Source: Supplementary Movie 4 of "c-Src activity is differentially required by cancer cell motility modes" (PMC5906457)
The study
The authors use human A375 melanoma cells (BRAF V600E mutant) to ask how activity of the tyrosine kinase Src affects the way cancer cells move, on adhesive surfaces, on non-adhesive surfaces and under confinement.

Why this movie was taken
It is the mutant Src condition on an adhesive surface, to be compared with a cell expressing wild-type Src. A living A375 cell on fibronectin-coated glass (25 µg/mL) expresses EGFP-c-Src Y529F, an open, constitutively active form of Src, and FusionRed-paxillin, a focal adhesion marker. No drug is added. Spinning disk confocal time-lapse. Three panels show the same field: left, c-Src Y529F (greyscale); middle, paxillin (greyscale); right, composite with c-Src Y529F in green and paxillin in red, so overlap looks yellow. The printed clock runs from 0 to 360 min over 121 frames, so about 3 min per frame. No scale bar is visible in the frames seen.

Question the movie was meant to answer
How do the shape, edges and position of a cell expressing this Src form behave over time on fibronectin, and where are Src and paxillin found?

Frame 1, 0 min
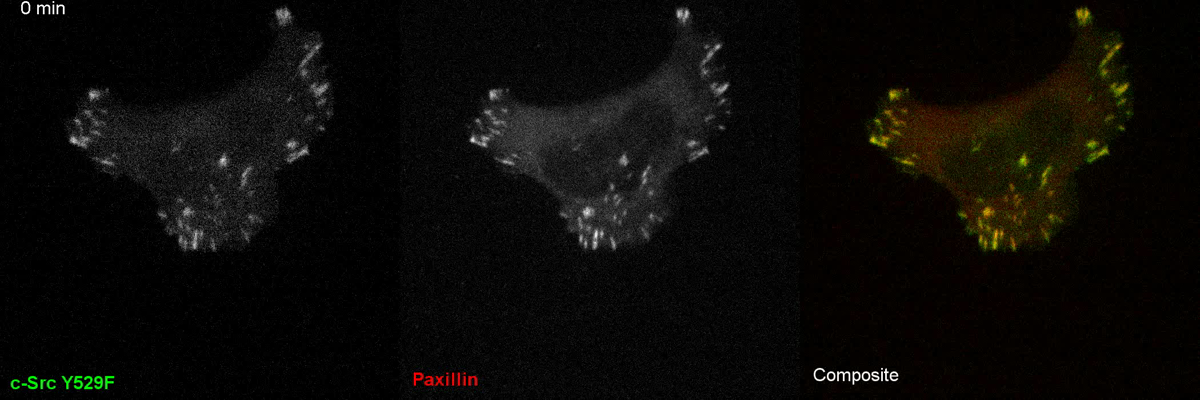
This A375 melanoma cell grips fibronectin through integrins, whose cytoplasmic tails gather paxillin and other adaptors into focal adhesions that couple to contractile actin. Src normally works here as a switch: its phosphorylated C-terminal tyrosine folds back onto its own SH2 domain and keeps the kinase closed. Y529F removes that tyrosine, so this Src stays open, with its SH2 and SH3 domains free to dock and its kinase active. In other cells, active Src phosphorylates FAK, paxillin and p130Cas, which speeds adhesion turnover and promotes Rac-driven protrusion. The experiment asks what permanently open Src does to the edges, shape and travel of a spread cell.

At the start the cell is well spread and anchored at three lobes, each holding a cluster of short, mostly radial adhesions. The edges between lobes are nearly free of adhesions and at least one curves inward, as expected of a membrane under tension between anchor points, so the cell is probably contractile. Src and paxillin coincide in nearly all of these plaques, including a few beneath the cell body. Outside them, paxillin fills the cytoplasm and spares the nucleus, whereas Src is faint and more even, consistent with a membrane-bound pool. No lobe is clearly the front, and one frame cannot show turnover.

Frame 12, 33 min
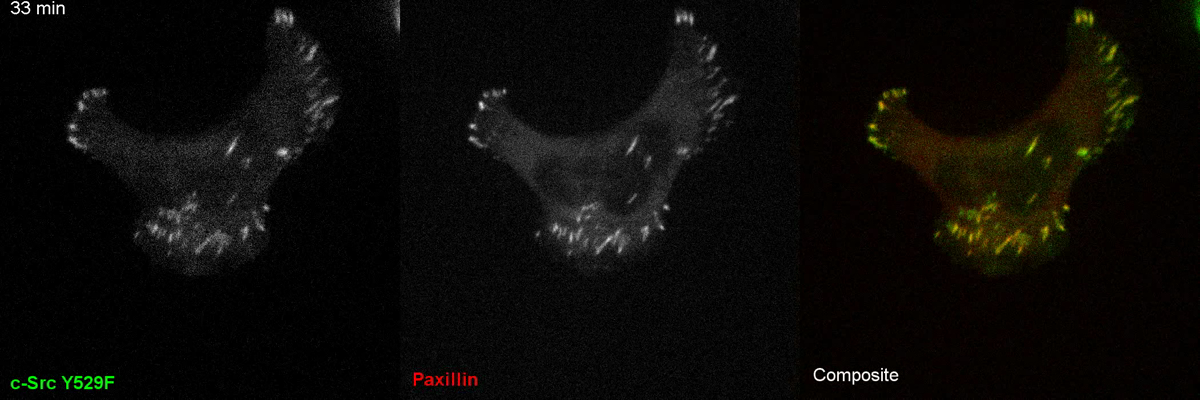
The cell is beginning to polarise: it extends the broad lobe opposite its curved edge while drawing that edge in between the two side lobes. The broad lobe advances in steps, with small retreats between them. At 12 min a thin, adhesion-free margin lies ahead of its plaques; by 15 it has shrunk to fine spikes, by 21 adhesions line a more advanced edge, and at 33 min a fresh margin extends beyond them. This fits actin-driven protrusion that falls back unless new integrin clusters anchor it. The bright plaque at the base of this lobe breaks up, so adhesions are turning over within minutes.

The lobe with the outward-facing row of adhesions throws out a thin sheet at 18 min and loses it by 21, ending only slightly further out. The opposite side lobe loses its inner adhesions but keeps those at its tip, and with the deepening curve this suggests contraction against firm anchors. The nucleus shifts toward the broad lobe. Src still marks nearly every paxillin plaque, new ones included, so open Src probably joins adhesions early, and its presence is compatible with assembly as well as disassembly.

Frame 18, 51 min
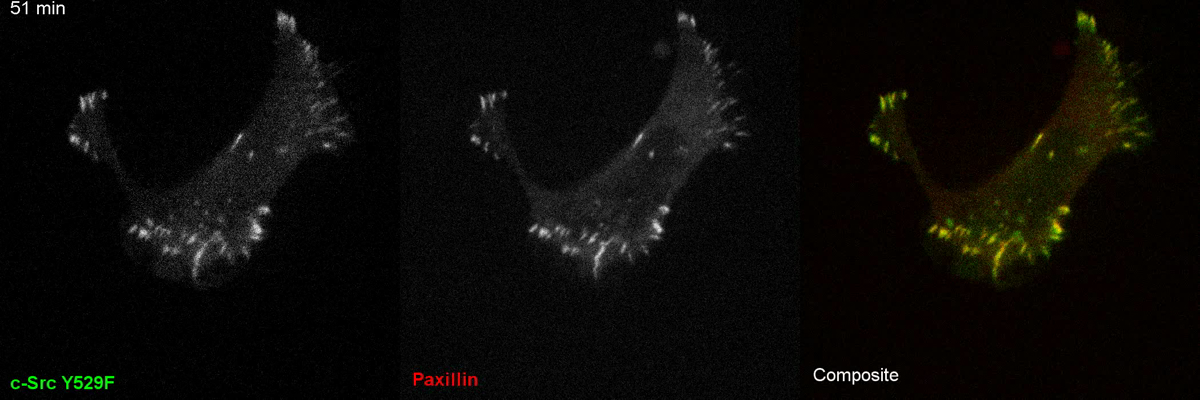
The cell is turning one side lobe into a tail and gathering its body along the axis joining the other two lobes. The shrinking lobe narrows to a stalk while its tip plaques, rich in Src and paxillin, hold. Contraction is therefore probably outpacing adhesion release there, and open Src does not by itself dissolve these anchors. The curved edge draws in until it reaches a persistent plaque beneath the body.

The two remaining lobes protrude in bursts. The outward-facing lobe spreads a thin sheet at 39 and 48 min and loses it within one frame, leaving fine spikes, while the broad lobe shows margins at 33, 42 and 51 min. This could be competition for Rac or actin, but so few cycles cannot show it. The margin I noted at 33 min was gone by 36, so it did not mark a stable front.

Src shows these sheets better than paxillin does, as a membrane-bound pool would. The broad lobe sheds inner adhesions, while one plaque lengthens outward and those on its flank brighten.

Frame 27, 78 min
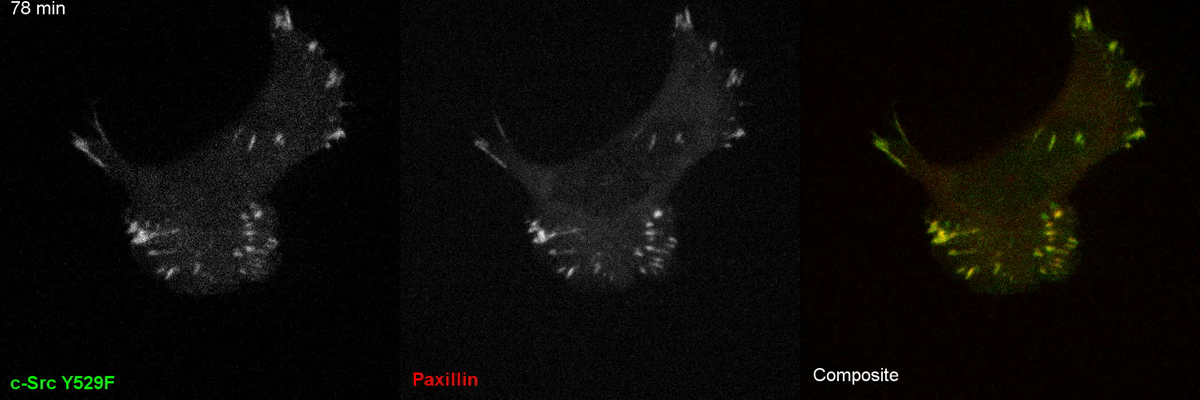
The cell is rebuilding its broad lobe around a wider edge while its tail first refills and then strips down to two thin prongs. The sheet beyond the broad lobe's plaques collapses by 54 min, leaving fine spikes, returns at 60, is lost again by 63 to 66 and spreads broadly at 69. At 72 min small radial adhesions line much of the edge; the sheet at the tip has again fallen back to spikes, but the lobe keeps its new width and the tip sheet returns at 78. New integrin clusters probably hold the flank gained by protrusion, while the tip has barely advanced. The long central plaque shortens and disappears, while streaks on the two flanks point inward, suggesting tension across the lobe.

In the tail, the stalk that was narrowest at 51 min more than doubles in width by 63, so its thinning was reversible and cytoplasm probably flowed back in. From 69 min membrane withdraws between the tip anchors, whose plaques draw out into lines along the direction of pull. The prong nearer the curved edge already slides inward and fades by 78, leaving a thin fibre behind it, whereas the other still holds. Src and paxillin stay together there, so the anchors are being remodelled, probably under load. The outward-facing lobe swaps many fine adhesions for fewer, coarser clusters, and the plaque at the curved edge fades in place.

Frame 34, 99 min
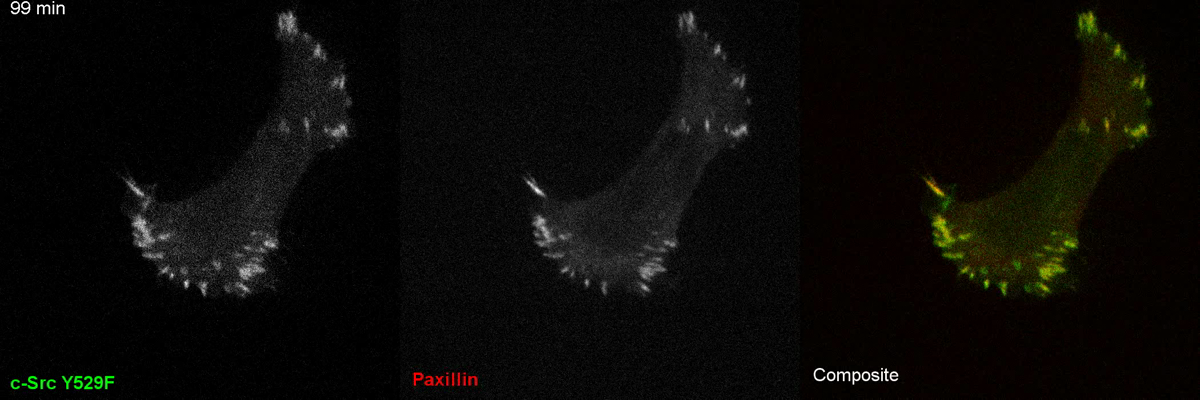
The cell releases its tail and becomes two-ended. From 78 to 87 min both prongs' plaques slip inward, trailing thin fibres, so the anchors yield gradually before they fail. By 90 the tail body has collapsed into the broad lobe, leaving one thin fibre toward the old anchor, shortened by 93. This slow slip followed by rapid recoil suggests that adhesion under tension gave way, by Src-driven disassembly or mechanical failure. The surviving plaque is a stub about a quarter of the starting cell width inward of the original anchor. There it stays in place and brightens in paxillin: its paxillin-to-Src ratio rises by about half over that of the prong before release, while the cell's other plaques do not change. The two proteins' proportions can therefore diverge in one structure, perhaps as it compacts or re-grips.

The broad lobe's sheet still flickers: it collapses at 81, returns at 84, spreads on the flank away from the tail at 96 and is mostly gone by 99. Adhesions first seen at its tip at 81 to 84 help build a nearly continuous arc, so anchorage outlasts protrusion.

The outward-facing lobe holds its tip while the bridge narrows and the curved edge moves in. One inner plaque vanishes and another appears nearer the opposite edge. This lobe has not yielded, so the cell mostly reshapes, although its body shifts toward the broad lobe as the tail comes in.

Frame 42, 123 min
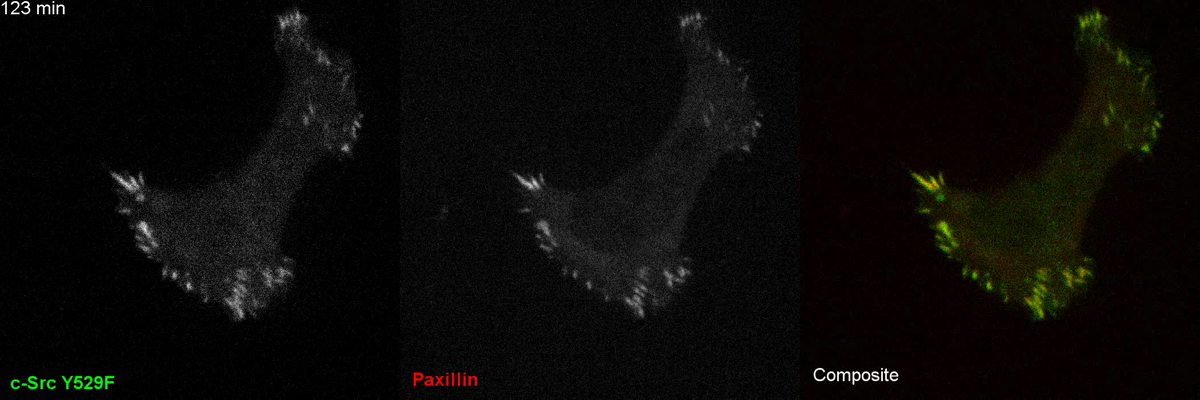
The cell is splitting its broad lobe into two anchored corners, so the smooth arc of adhesions becomes a wedge. At the corner away from the old tail, a sheet spreads ahead of the plaques at 108 min. By 111 a column of new plaques, carrying both Src and paxillin, reaches into the space it covered and stays through 123, moving the edge outward. Integrin clusters probably captured this protrusion before it could collapse, while older plaques behind it, along the flank and inside the lobe, disassemble.

The tail remnant has re-gripped, which favours that reading of the paxillin-rich stub over simple compaction. A sheet surrounds it at 111 and is gone by 114, yet by 120 the single streak has become a fan of Src-rich plaques. A failed tail can therefore be reused as an anchor.

The outward-facing lobe exchanges coarse clusters for finer ones and pushes its side slightly outward, while its tip holds. With both ends anchored, the cell still gains little net travel.

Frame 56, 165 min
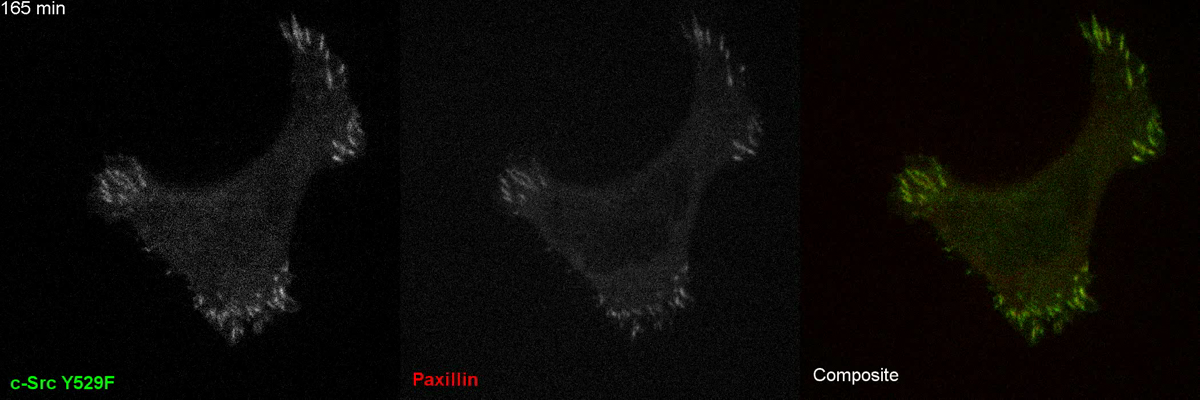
The cell has turned its old tail site into a full third lobe, returning to a three-cornered stance much like its starting shape. The few bright streaks there multiply and spread outward from 138 to 150 min, becoming a rounded pad of short plaques with an adhesion-free Src-labelled margin at 165. This extends the earlier re-gripping into local protrusion that has gained ground.

Between this lobe and the broad lobe's leading corner, adhesions disappear in sequence: the large flank cluster weakens through 150 and is a trace by 159, and the edge draws inward. Integrin contacts are probably disassembling under Src signalling while contraction straightens the edge between firmer anchors. The leading corner instead replaces its clumped plaques with finer ones in an advancing arc. Assembly and loss thus coexist under the same open Src, so local context must matter.

The outward-facing lobe loses its inner plaque and segregates adhesions into tip streaks and a side cluster, the edge between them flattening. Paxillin dims overall, possibly by bleaching, but still coincides with Src.

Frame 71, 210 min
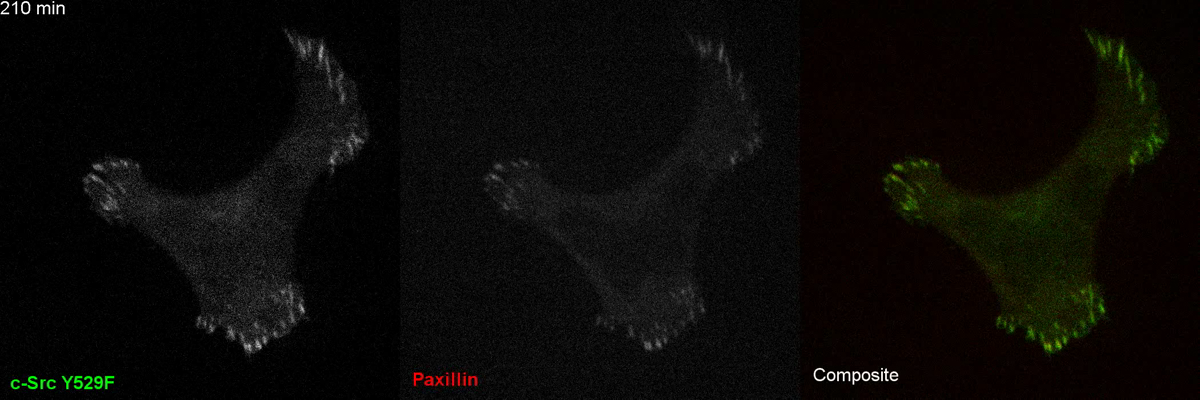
The cell is shifting its broad lobe sideways, away from the old tail, by capturing a new sheet. At 174 min the lobe's membrane has pulled back between plaques, leaving fine spikes. By 180 a Src-labelled, adhesion-free sheet fills the gap between the tip plaques and the flank cluster, and by 195 small plaques line its edge. The flank cluster, briefly stranded inside, is replaced by 204 to 210 with a row at the margin, probably by disassembly and new assembly. The small plaques toward the old tail vanish, and the edge there changes from nearly straight to curved inward, as expected under contraction.

The old tail lobe clears its inner plaques, re-forms them at its rim and lengthens some, suggesting growth under load. The outward-facing lobe bulges along its flank with new plaques, while its tip, which held before, slowly recedes. Open Src thus still permits load-bearing adhesions, and three competing anchors leave the body almost in place.

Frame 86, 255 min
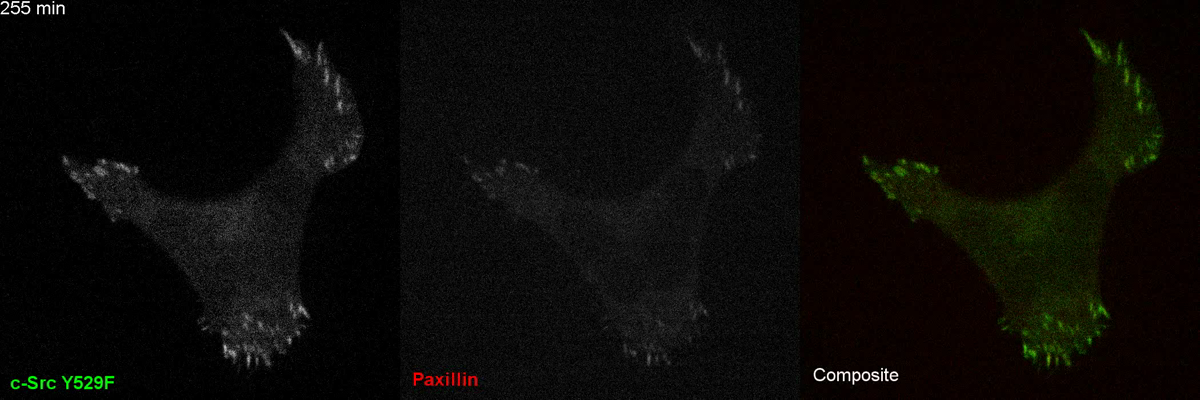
The cell is pushing out its broad lobe and old tail lobe in different ways, stretching itself between anchors more than travelling. In the broad lobe, a Src-labelled sheet spreads beyond the plaques at 225 min and again at 237, but by 240 it is tearing back beside the tip and by 243 it has collapsed, leaving plaques and spikes standing out from the retreating membrane. A new sheet refills the gap by 249, and by 255 a comb of short radial adhesions lines the advanced margin, with older plaques left behind as an inner row. The ground was therefore gained by repeated protrusion, and integrin clusters probably secured a later attempt rather than the first. Plaques on the side toward the old tail weaken.

The old tail lobe changes from a rounded pad to a tapered point. A small spike appears by 225, then its tip gains ground and carries plaques, while the long inner streaks fade. This suggests narrow protrusion coupled to disassembly behind it.

The outward-facing lobe now holds its tip, so its earlier recession did not continue. Membrane draws in between sharpened tip plaques and the side cluster thins, consistent with contraction against persistent anchors. Paxillin is still detectable in many Src plaques, but its dimness limits comparing their proportions.

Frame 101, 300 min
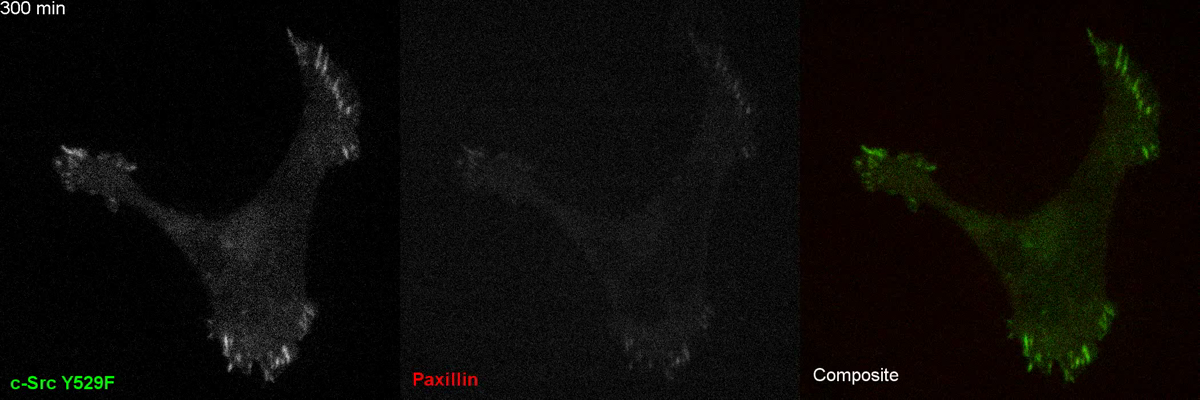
The cell is thinning its old tail lobe into a stalk again, much as it did before the first release, but this time the far end stays broad and well anchored. Both edges flanking the stalk draw inward and the curved edge deepens, so the stalk loses more than half its width, mostly after 270 min. Meanwhile the lobe's tip gains slightly outward, changing from a point to a blunt pad with Src plaques at its front and along its sides. Contraction of the cell body is probably pulling cytoplasm out of the neck while integrin contacts at the end resist, and nothing has yet released.

The broad lobe throws a wide, Src-labelled sheet around its tip and tail-side flank at 282 min and loses it by 285, keeping only spikes, so most of that burst gains nothing; its edge ends only slightly further out. It clears its inner plaques late: several persist at 285 min, fade by 294 and are nearly gone by 300. The evenly spaced comb becomes fewer, longer marginal clusters, consistent with disassembly of older contacts and growth of loaded ones.

The outward-facing lobe refills the gap between its tip spikes by 270, then builds a row of parallel streaks as its lower cluster shrinks. Paxillin remains traceable in the stronger plaques, though faint.

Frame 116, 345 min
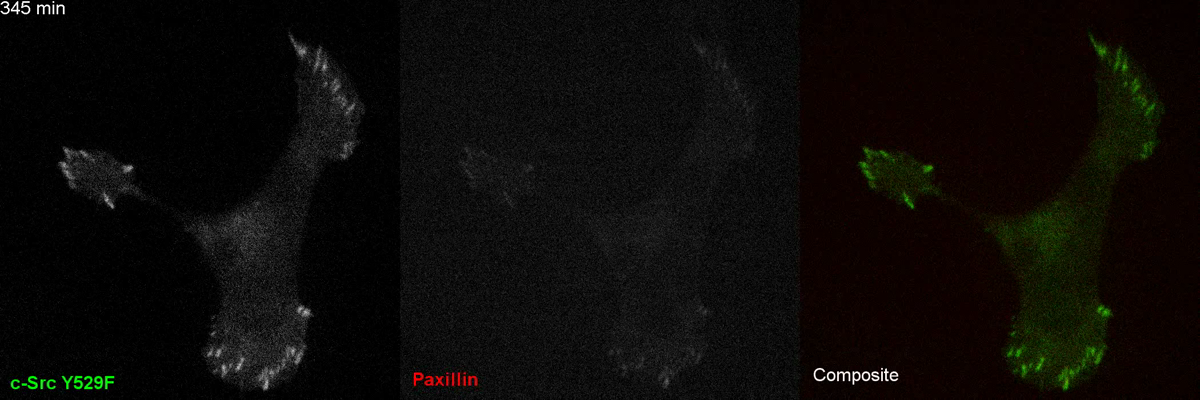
The cell is draining its old tail lobe into a nearly isolated pad, tied to the body by a thin thread. The stalk loses most of its width between 306 and 330 min and then thins more slowly, with no recoil by 345. Contraction has probably moved cytoplasm into the body while integrin contacts resist. The pad's tip draws back only slightly, while two plaques at its rear corners become more distinct. Anchors therefore surround the pad, which may let it carry some tension locally; the first tail, held mainly by tip plaques, gave way after less extreme thinning of its body.

In the broad lobe, a bulge on the flank toward the old tail gains small Src plaques, and the bright cluster there breaks into finer ones. The opposite flank keeps one compact corner plaque as the edge draws in beside it.

The outward-facing lobe's plaques become staggered at 315 to 324, then mostly realign while its tip holds. Turnover thus continues without appreciable body travel. Paxillin, though dim, still marks the stronger Src plaques.

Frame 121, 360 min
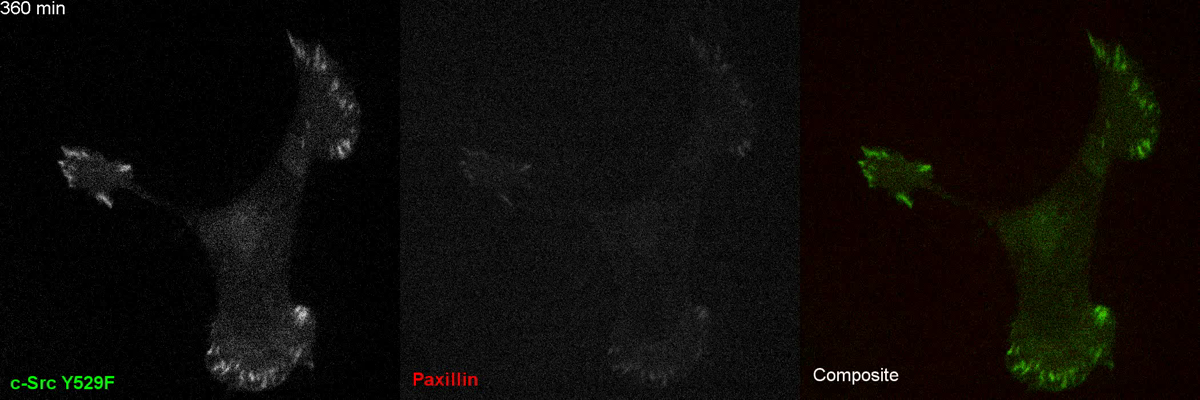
The cell ends the movie still held at three sites, with its old tail pad tied to the body by the same thin thread. The pad barely moves and keeps its rim and rear-corner plaques, so anchorage there probably still matches any tension, and a second release is not seen.

Remodelling is clearest on the broad lobe's flank away from the tail. The compact corner plaque grows into a bright cluster of short plaques from about 351 min, roughly doubling its Src signal by 360, with paxillin detectable too. A margin bulges outward beside it, leaving older, dimmer plaques behind, while the edge above draws inward. The corner is probably recruiting integrins under load and anchoring renewed protrusion; the edge I described as drawing in there has reversed locally.

The outward-facing lobe strengthens its lower cluster and gains faint inner Src streaks by 354 to 360 min.

Over six hours, open Src accompanies continual adhesion assembly and loss. The small shifts of each interval have also added up: the broad lobe's margin lies about half a starting cell width beyond where it began, and the centre of the whole cell has moved by about a third of that width, so slow travel accompanies the reshaping. Whether wild-type Src differs requires the comparison movie.

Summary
This melanoma cell moves by coupling actin-driven protrusion to integrin adhesions and, probably, by pulling its body against them. Permanently open Src sits in almost every discernible paxillin plaque, and those plaques form and disappear throughout. The cell starts with three anchored lobes. One thins to a narrow stalk by 51 min, refills by 63, and is a two-pronged tail by 78. Its plaques slip inward until 87 min and its body recoils by 90, leaving a paxillin-rich stub well inward of the original anchor. The stub re-grips at 111 to 120 min and grows into a full lobe by 165 min.

The broad lobe repeatedly extends thin sheets. Most collapse within a frame or two (for example 33, 69, 243 and 282 min); ground is kept where new plaques line the edge, as at 111, 195 and 255 min. From 270 min the rebuilt lobe drains into a pad on a thread, still attached at 360 min. Across the movie the broad lobe's margin advances by about half the starting cell width, and the centre of the whole cell moves by about a third, roughly half of that by 99 min. The outward-facing lobe's tip stays within about a tenth of a cell width of its start, so the cell elongates as it creeps.

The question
The movie answers the descriptive question fairly clearly. The cell alternates between three-cornered and two-ended shapes, its edges protrude, collapse and retract locally, and its body shifts toward the broad lobe (compare 0, 78, 165, 255 and 360 min). Src and paxillin share peripheral plaques and some beneath the body: at 0 min, 30 of 32 paxillin plaques carry Src. Src also marks thin, adhesion-free sheets, where it keeps about two-thirds of its cell-body level while paxillin keeps about a third. Paxillin fills the cytoplasm and spares the nucleus, and from about 210 min both proteins are brighter in the cytoplasm beside it. Paxillin fades steadily, as bleaching would do, which weakens comparison by 255 to 360 min.

The companion wild-type movie looks different. There Src is brightest beside the nucleus and along the membrane, and until 255 min none of the paxillin plaques examined stands out in Src, although paxillin marks them strongly. That cell's edges change less and its centre moves by less than a tenth of its own width. This fits work in U2OS cells, where open Src, but not wild-type, gathers visibly in adhesions and needs its SH2 domain to do so [PMC4683442]. The Src location difference is large; with one cell per condition, the motility difference is only suggestive.

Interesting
A failed tail becomes an anchor again (90 to 165 min). The stub re-grips about a quarter of a cell width inward of the original anchor, so that original patch of fibronectin cannot explain it. Its paxillin-to-Src ratio is about 1.5 times that of the other plaques at 96 to 99 min, so retained material may seed new adhesions. The reuse is clear, its cause uncertain. Photoablating stubs, or imaging integrin and labelled fibronectin, could test this.

The second tail drains without recoil (270 to 360 min), to a far thinner thread than the first tail, which released while its body was still several times wider. Plaques around the pad may balance tension locally, sparing the thread. I am moderately confident of the geometry but not the forces. Traction microscopy and laser cutting of the thread would test this; little recoil would support it.

Adhesions assemble at one edge while disappearing at another, although Src is present at both (108 to 165 min). Local tension or substrate phosphorylation may decide their fate. The coexistence is clear, the mechanism a guess. A Src activity sensor with a tension sensor, and acute Src or myosin inhibition, could test it.

